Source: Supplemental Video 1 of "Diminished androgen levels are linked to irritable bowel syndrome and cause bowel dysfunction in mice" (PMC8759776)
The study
The authors ask whether androgens, such as testosterone, take part in controlling gut movement. They remove the testes of wild-type male mice shortly after puberty (bilateral orchiectomy, ORCH) and compare them with littermates given a sham operation (SHAM), using transit tests in live mice, tissue staining and recordings of isolated gut.

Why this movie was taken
To look at the motor activity of the colon itself, outside the body. The enteric nervous system lies within the gut wall, so an isolated colon can still contract. Full-length colons were taken from 10-week-old mice four weeks after surgery and filmed side by side: SHAM in the top bath, ORCH in the bottom bath. In both, the oral end is on the left and the anal end on the right. There is no fluorescent marker; contraction is seen as a change in gut width. No clock or scale bar is visible in the frames supplied, and the frame interval and playback speed are not stated.

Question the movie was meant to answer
How do the contractions of the two colons compare in where they start, how far and in which direction they travel, and how regular they are?

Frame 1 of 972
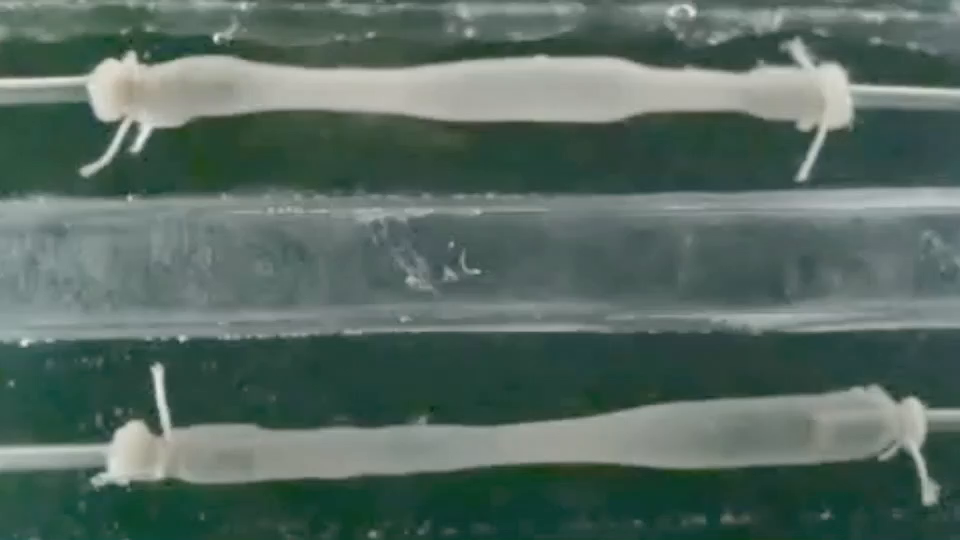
Each colon is a fluid-filled muscular tube that carries its own control circuit. Circular and longitudinal smooth muscle lie on either side of the myenteric plexus, whose sensory neurons, interneurons and motor neurons detect wall stretch. In isolated colon, local distension is known to excite muscle on the oral side and relax it on the anal side (PMC3997013), mainly through acetylcholine and tachykinins orally and nitric oxide and purines anally. When that polarity holds, a ring of contraction sweeps anally as a colonic migrating motor complex. In mouse this complex depends on enteric nerves (PMC3796268); how much interstitial cell pacemaking adds is debated. Stretch, including simple mounting on tubes, makes it more frequent and longer (PMC4021129). With brain and spinal input cut and circulating hormones gone, a difference between SHAM and ORCH could reflect what four weeks of androgen loss left in the gut wall, but also unequal stretch.

Both colons are tied over tubes at each end, and the bulges there, including the SHAM oral bulge, are wall held open mechanically. Between the tubes, the SHAM colon is distended along its middle and narrower on either side. The ORCH colon is narrowest around its middle and widens through its anal half. The narrow zones are probably circular muscle holding tone or contracting, but uneven filling could look the same, and one frame cannot show whether any is travelling.

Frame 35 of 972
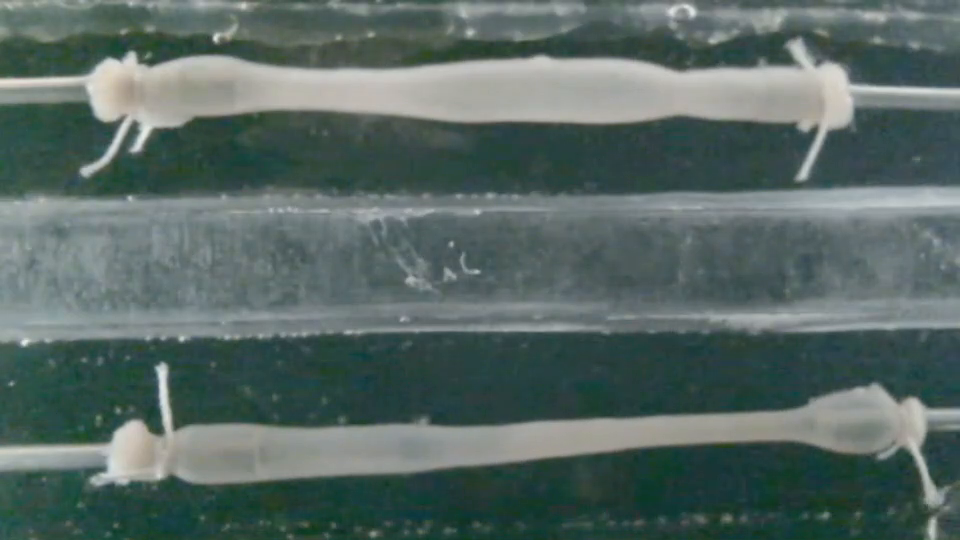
The ORCH colon sends a contraction anally, so four weeks without testicular androgens has not abolished propagating activity in this gut. The narrow zone in its middle was therefore active contraction, not just uneven filling: its leading edge advances through the distended anal half, which becomes a thin, more opaque tube as the wall thickens. Most of the advance is over by about frame 24; the edge then slows short of the anal tie, leaving a bulb around the outlet tube, where the wall may be mechanically held open. Circular muscle behind the edge stays shortened, so this is a long, sustained contraction rather than a narrow ring, probably driven by excitatory motor neurons recruited in sequence. The proximal muscle takes part only weakly: a shallow, uneven constriction just beyond the inlet tube peaks around frame 9, shifts anally and eases by the end. The main contraction was already under way at the start, so its origin is unseen.

The SHAM colon changes less. Its middle bulge extends slightly anally as the constricted stretch before the outlet widens, from its anal end first. A local distal contraction was probably ending there, although passive filling could contribute; no wave crosses this colon yet. One wave says nothing about regularity.

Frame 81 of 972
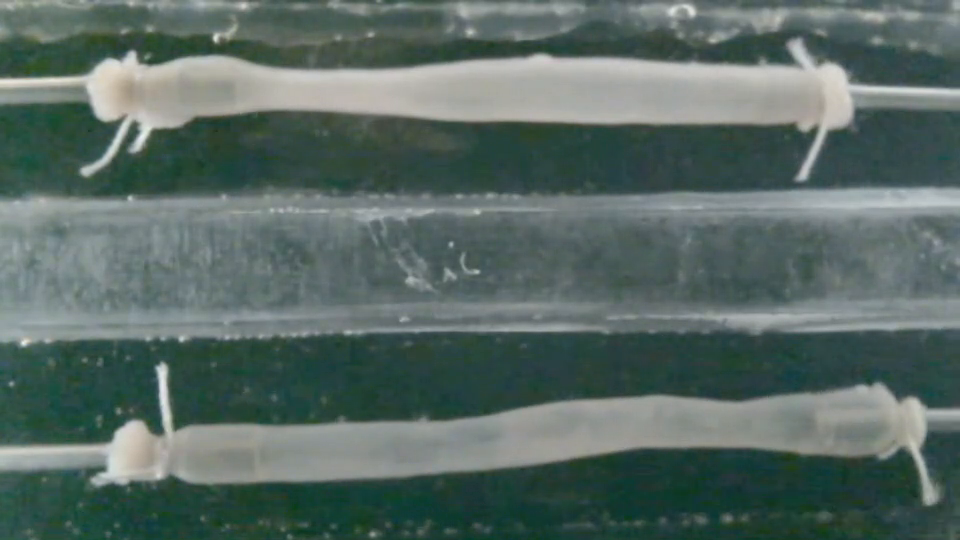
The ORCH colon ends its contraction by relaxing in the order it contracted. The wall widens first near mid-colon, then progressively toward the anus, until only a shallow waist remains before the outlet bulb. This release takes longer than the rapid advance of the leading edge, and the wall turns translucent as it stretches thin again. Excitatory motor drive has probably ended, letting muscle calcium fall and myosin dephosphorylate, perhaps helped by returning nitrergic inhibition. The oral half hardly narrows meanwhile, so the refilling fluid probably enters through the tubes. The whole sequence now reads as a propagated contraction with an orderly recovery, not a permanent spasm.

The SHAM colon loses its distal constriction, leaving one evenly wide chamber from mid-colon to the anal tie. Circular muscle there has probably relaxed, or filling has overcome its tone. The narrow segment beyond the oral bulge stays in place, so it looks like sustained tone. No SHAM wave has yet propagated.

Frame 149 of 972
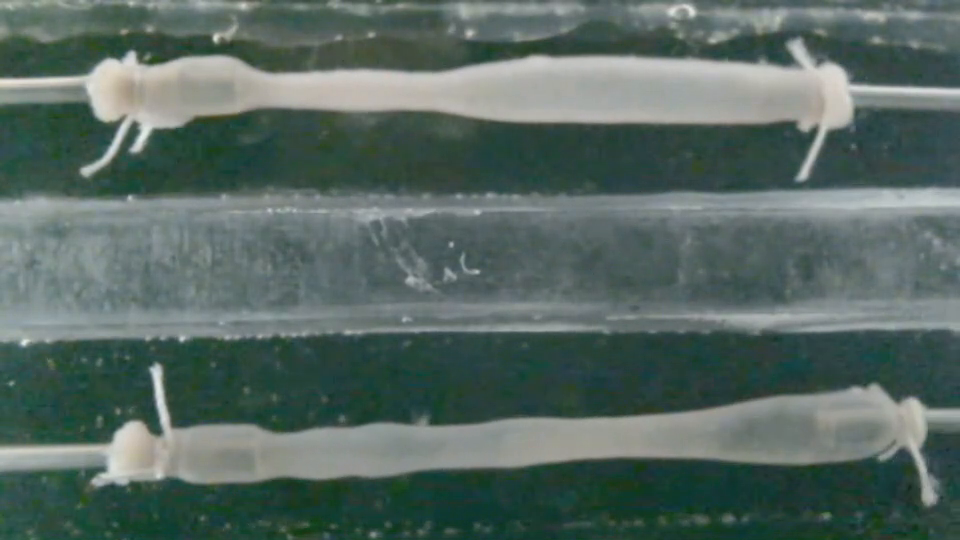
Both colons now start contracting, from different places. The SHAM narrow segment just beyond the oral bulge tightens gradually, then lengthens toward mid-colon, with much of its advance near the end of the interval. Its distal edge moves anally while the chamber ahead stays wide, as expected if a proximal contraction is pushing fluid into relaxed wall. My earlier reading of this segment as sustained tone now looks incomplete: it seems to be the starting site of a wave, though how far it will travel is not yet clear.

The ORCH colon first finishes refilling and is broadly wide by about frame 115. Circular muscle then contracts again around mid-colon from about frame 121, and the edge runs anally, leaving only the last stretch before the outlet distended. The wall beside the inlet tube begins to narrow separately, from about frame 139, and this shallow constriction, roughly a fifth of the width, moves anally through the oral half. The main wave thus starts mid-colon, while the proximal muscle joins late and weakly, so it is not bypassed entirely. Refilling probably restored the stretch that triggers enteric neurons. The wave's return shows the circuit can repeat, but two waves cannot establish regularity.

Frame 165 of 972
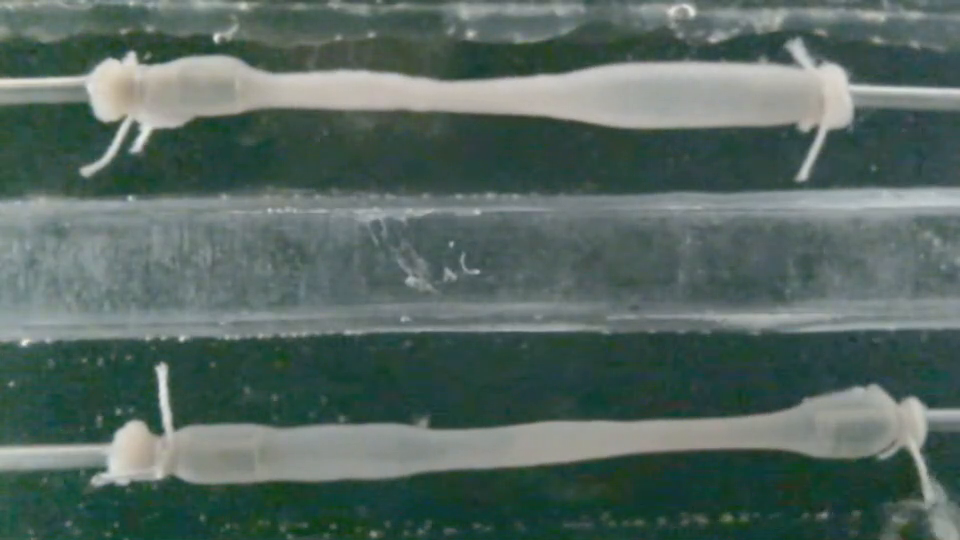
The SHAM colon now carries its contraction to mid-colon and beyond, confirming that the narrow proximal segment was launching a propagating wave. The leading edge moves anally at a fairly steady pace, and the narrowest point moves from beside the oral bulge to just oral of mid-colon, while the proximal segment behind stays contracted. Each stretch of circular muscle is probably recruited in turn by ascending excitation from the distended wall ahead. That distal chamber shortens but hardly widens, so displaced fluid probably leaves through the outlet; descending inhibition may keep the wall there slack.

The ORCH colon drives its second wave almost to the anal end, again leaving a bulb around the outlet tube, so both waves share the same terminal limit. Its shallow proximal constriction meanwhile fades within the oral half by about frame 161, and the wall there widens and smooths. Proximal excitation was probably too weak or brief to add force to the distal wave, and fluid may be entering from the inlet, though some backflow is possible. This supports a mid-colon origin: ORCH contracts strongly from mid-colon onward while its proximal colon relaxes, whereas SHAM holds its proximal segment closed behind the wave.

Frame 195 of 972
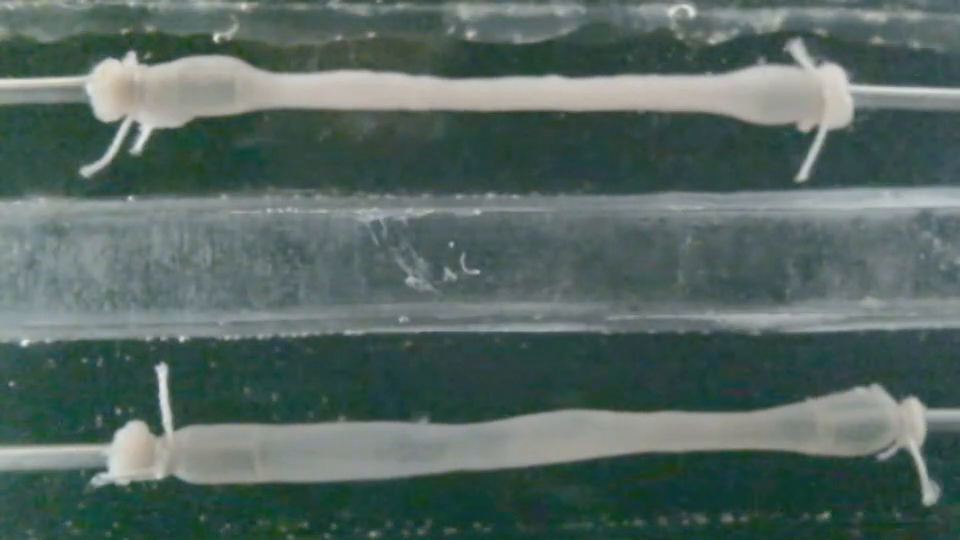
The SHAM colon carries its contraction almost to the anal tie, completing a wave that began just beyond the oral bulge and has crossed most of the colon. The edge advances at a fairly even pace, and each stretch of wall turns narrow and opaque as it passes, so excitatory motor neurons are probably recruiting circular muscle segment by segment without a break. The distal chamber shrinks to a short bulb without swelling, so fluid probably leaves through the outlet; the oral bulge is held open by its tube and cannot show whether any flows back. The proximal muscle stays shortened, leaving nearly all the free wall contracted at once. In mouse colon, a front that advances while the proximal part stays contracted is the known form of the long-distance contraction, the most forceful propulsive motor complex (PMC7040375). The SHAM wave also spares the wall around the outlet tube, which supports a mechanical limit rather than an effect of androgen loss.

The ORCH colon begins relaxing from its second wave, again widening first near mid-colon, with its narrowest stretch now just before the outlet bulb. Its recovery order is therefore repeatable so far, but its two waves have been strong only from mid-colon anally.

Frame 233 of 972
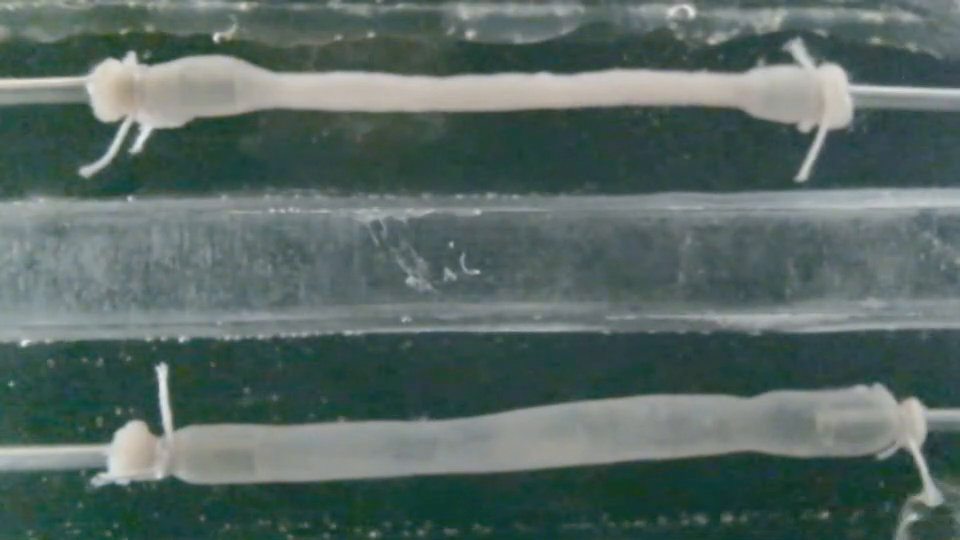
The SHAM colon finishes its wave and then holds it. The leading edge creeps the last short distance to the outlet bulb, mostly by about frame 214, and stops there, while the wall from the oral bulge to that bulb stays narrow and opaque. Circular muscle along nearly the whole length is still shortened, probably by continuing cholinergic and tachykinin drive, although slow cross-bridge detachment could also maintain tone. The proximal segment, first to contract, shows no clear release, so the order of SHAM relaxation is still unknown. With the lumen this narrow throughout, little fluid can remain between the two tubes.

The ORCH colon meanwhile completes its second relaxation. Its wall widens from mid-colon anally and turns translucent, leaving a shallow waist just before the outlet, as after the first wave. Refilling probably restores distal stretch and could prime another contraction, but none has begun. ORCH has reset while SHAM remains contracted, so the two are out of phase, as expected of independently controlled preparations.

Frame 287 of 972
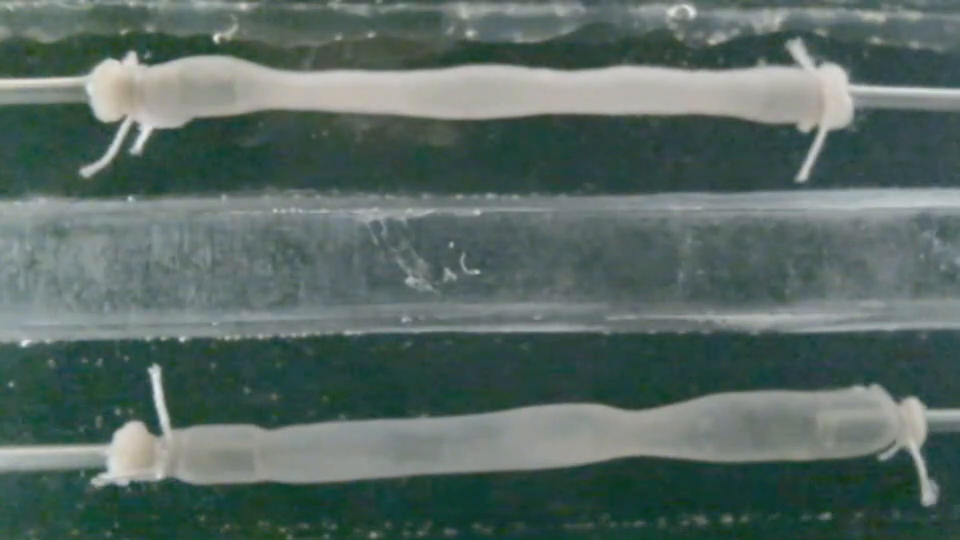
The SHAM colon now lets go of its wave, but not in the order it contracted. The wall widens first around mid-colon, from about frame 243, and the distal part follows unevenly until the outlet bulb almost merges with it. The segment beyond the oral bulge, first to contract, eases only slightly and stays narrow. Excitatory drive has probably faded in mid and distal circular muscle, while the proximal segment keeps tone from muscle or continuing neural input. Fluid may enter through its narrowed lumen or return from the outlet. The wall remains fairly opaque, so recovery looks incomplete.

The ORCH colon loses its last distal waist by about frame 251, then forms a shallow constriction around mid-colon from about frame 257. This moves anally and deepens into a clear ring by the end, with wide wall on both sides. A third contraction is probably starting, again led from mid-colon, with the wall beside the inlet tube only just beginning to narrow. Unlike the earlier long contractions it is still a local ring, and it may not propagate to the outlet.

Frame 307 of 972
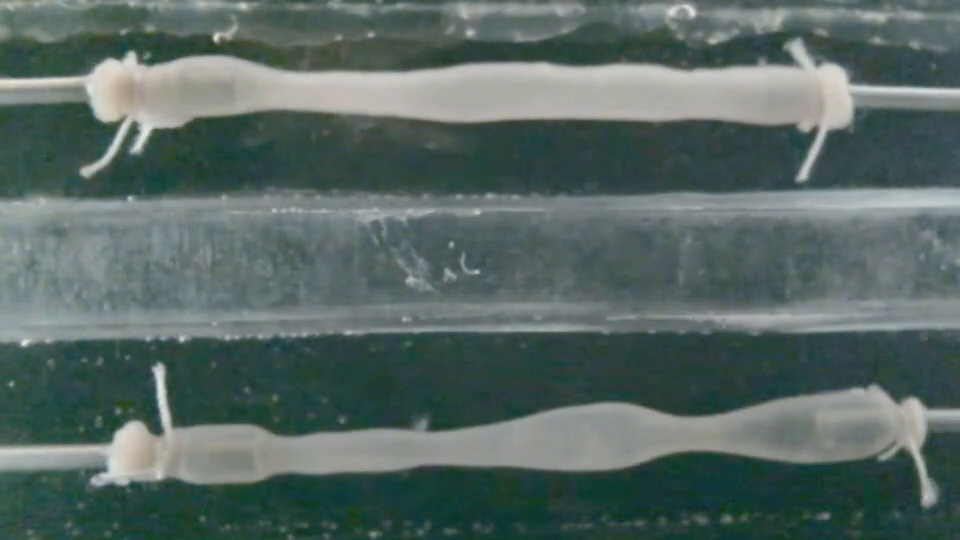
The ORCH colon now contracts in two separate places at once. Its distal ring deepens and moves slowly anally, while circular muscle between the inlet tube and mid-colon shortens over a long stretch, noticeably from about frame 294. The two zones enclose a relaxed chamber just anal to mid-colon, which bulges slightly, so the proximal contraction is probably pushing fluid toward the distal one. The ring has not closed, and some fluid may still pass through it. Two groups of enteric neurons could be active independently, or the distal ring could have been excited first and the proximal colon recruited later; width alone cannot separate these. The second contraction had the same order, but its proximal narrowing was shallow; this time the proximal wall falls to about 70% of its resting width. ORCH proximal muscle can therefore contract strongly, though no wave has yet travelled from it through the distal half.

The SHAM colon keeps relaxing. Its middle and distal wall widens into one smoother chamber, while the segment beyond the oral bulge still holds tone.

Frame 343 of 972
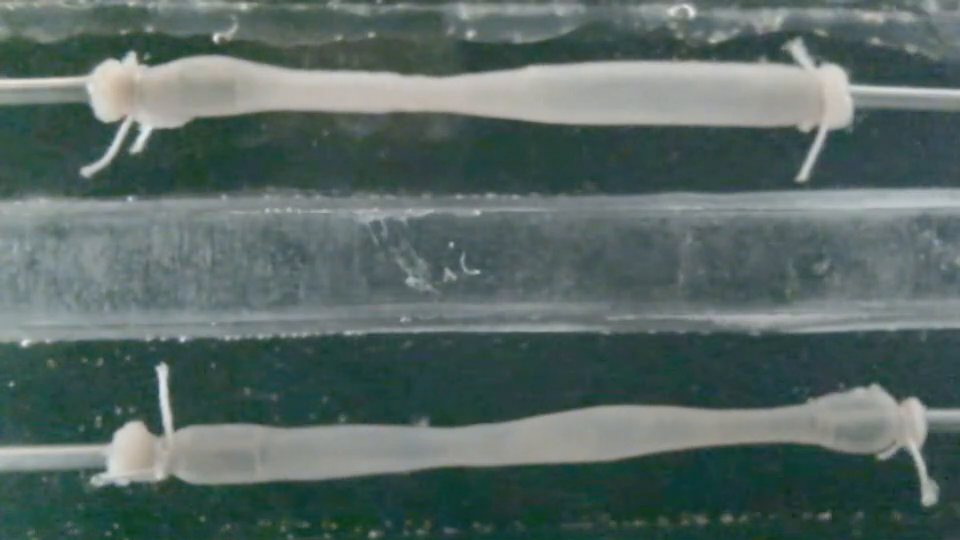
The SHAM colon launches a second wave, from the anal end of its narrow proximal segment. The edge leaves from about frame 331, and by the end the tightest point lies just oral of mid-colon. The segment beyond the oral bulge does not tighten beforehand, as it did in the first wave, and its most oral wall even widens slightly. Standing tone there, left from recovery, was apparently enough, so the travelling edge starts at the same place while the lead-in differs. The wall ahead is still refilling, perhaps helped by descending inhibition and fluid pushed from behind. Whether this wave will cross the distal half is still open.

The ORCH colon does not join its two contractions into one wave. The distal ring spreads quickly to the outlet bulb, mostly by about frame 325, and stays narrow. The proximal contraction edges anally past mid-colon and the trapped chamber shrinks until about frame 333, without being swept along. By then the most oral wall is already reopening, and at the end only a waist at mid-colon remains. Proximal excitation probably fades before recruiting the distal circuit, and the chamber's fluid could leave through the distal lumen or return orally. ORCH proximal muscle can contract, but full propagation again stays distal.

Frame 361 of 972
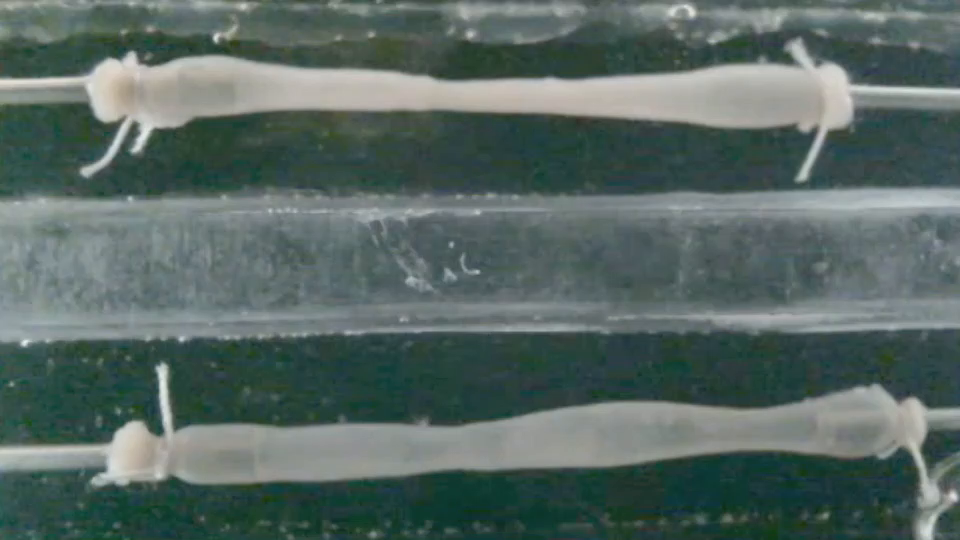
The SHAM colon now carries its second wave through mid-colon and into the distal half, settling the question left open at the last note. The narrow, opaque zone extends anally at a fairly even pace, a little faster than in the first wave, and the distal chamber shortens without swelling, so fluid again probably leaves through the outlet. Excitatory motor neurons are probably recruiting successive stretches of circular muscle as before. The wall just beyond the oral bulge goes on widening slightly behind the wave, so this contraction travels without the strong proximal squeeze that accompanied the first. Proximal drive is therefore probably weaker this time, yet the distal circuit still carries the wave. It has not yet reached the outlet.

The ORCH colon relaxes from its third distal contraction. Its wall widens gradually from the former trapped chamber toward the outlet, leaving a shallow waist before the bulb, and the mid-colon waist also eases. The distal muscle thus repeats its recovery order, while the earlier proximal contraction shows no sign of returning.

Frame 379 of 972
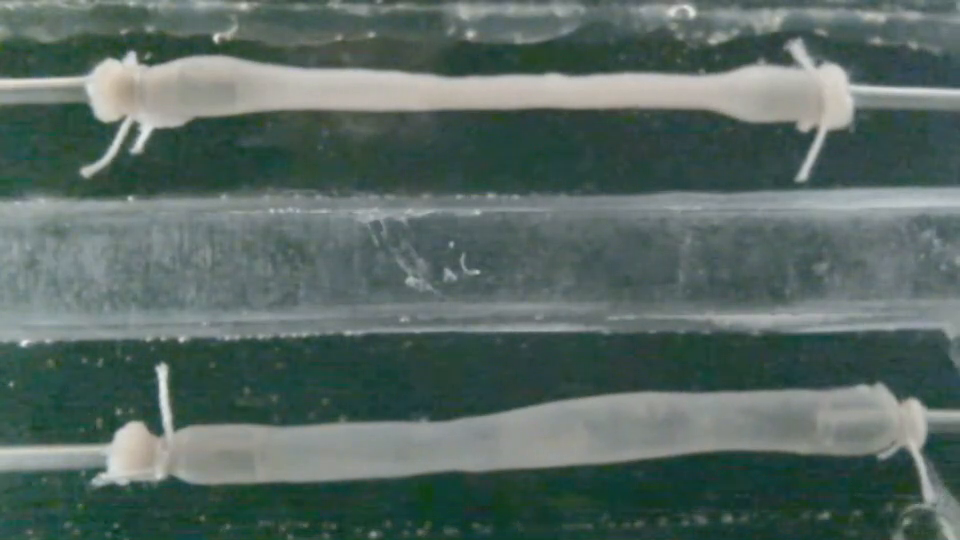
The SHAM colon brings its second wave close to the anal tie, so both waves have now run from the proximal segment through almost the whole organ. The leading edge advances at a fairly even pace until it slows near the outlet, and the distal half becomes as narrow and opaque as mid-colon. The remaining distal chamber shortens and becomes slightly slimmer instead of swelling, again favouring outflow at the anal end. The recruitment of circular muscle by enteric neurons thus looks repeatable in path and direction, although two waves say little about timing.

The ORCH colon has nearly completed its third distal recovery. The last waist before the outlet is shallow by about frame 379 but still visible, and the anal half around it is broadly wide and translucent, with mild narrowing at mid-colon. Excitatory drive there has probably ended, letting fluid restretch the wall. No new contraction is apparent in either half.

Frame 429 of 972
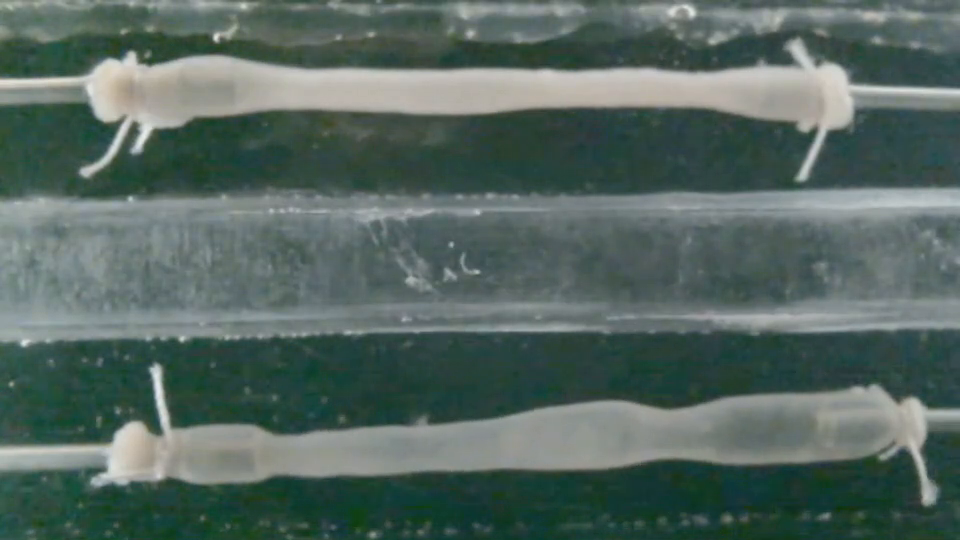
The ORCH colon begins a fourth contraction that repeats the two-site pattern of its third. Distension returns first, with the wall broadly wide by about frame 404. A shallow constriction then appears about two-thirds of the way along by frame 412, further anally than the mid-colon start of the earlier contractions, shifts anally and deepens into a ring that is still open. From about frame 417, circular muscle beyond the inlet tube also shortens, leaving a relaxed chamber between the two zones. Distal first, proximal soon after, is the order of the second and third contractions too, so the sites may be loosely linked, perhaps through fluid displacement or ascending neurons, though three cases could still be coincidence. Neither zone has yet travelled far.

The SHAM colon advances its second wave to the outlet bulb by about frame 396. Its mid-colon is already widening from about frame 387, before the front has quite stopped, and a long waist is left before the bulb while the segment beyond the oral bulge stays relatively narrow. Excitatory drive is probably fading there first, as after wave one, so SHAM recovery order also looks repeatable, and this wave is hardly held at all.

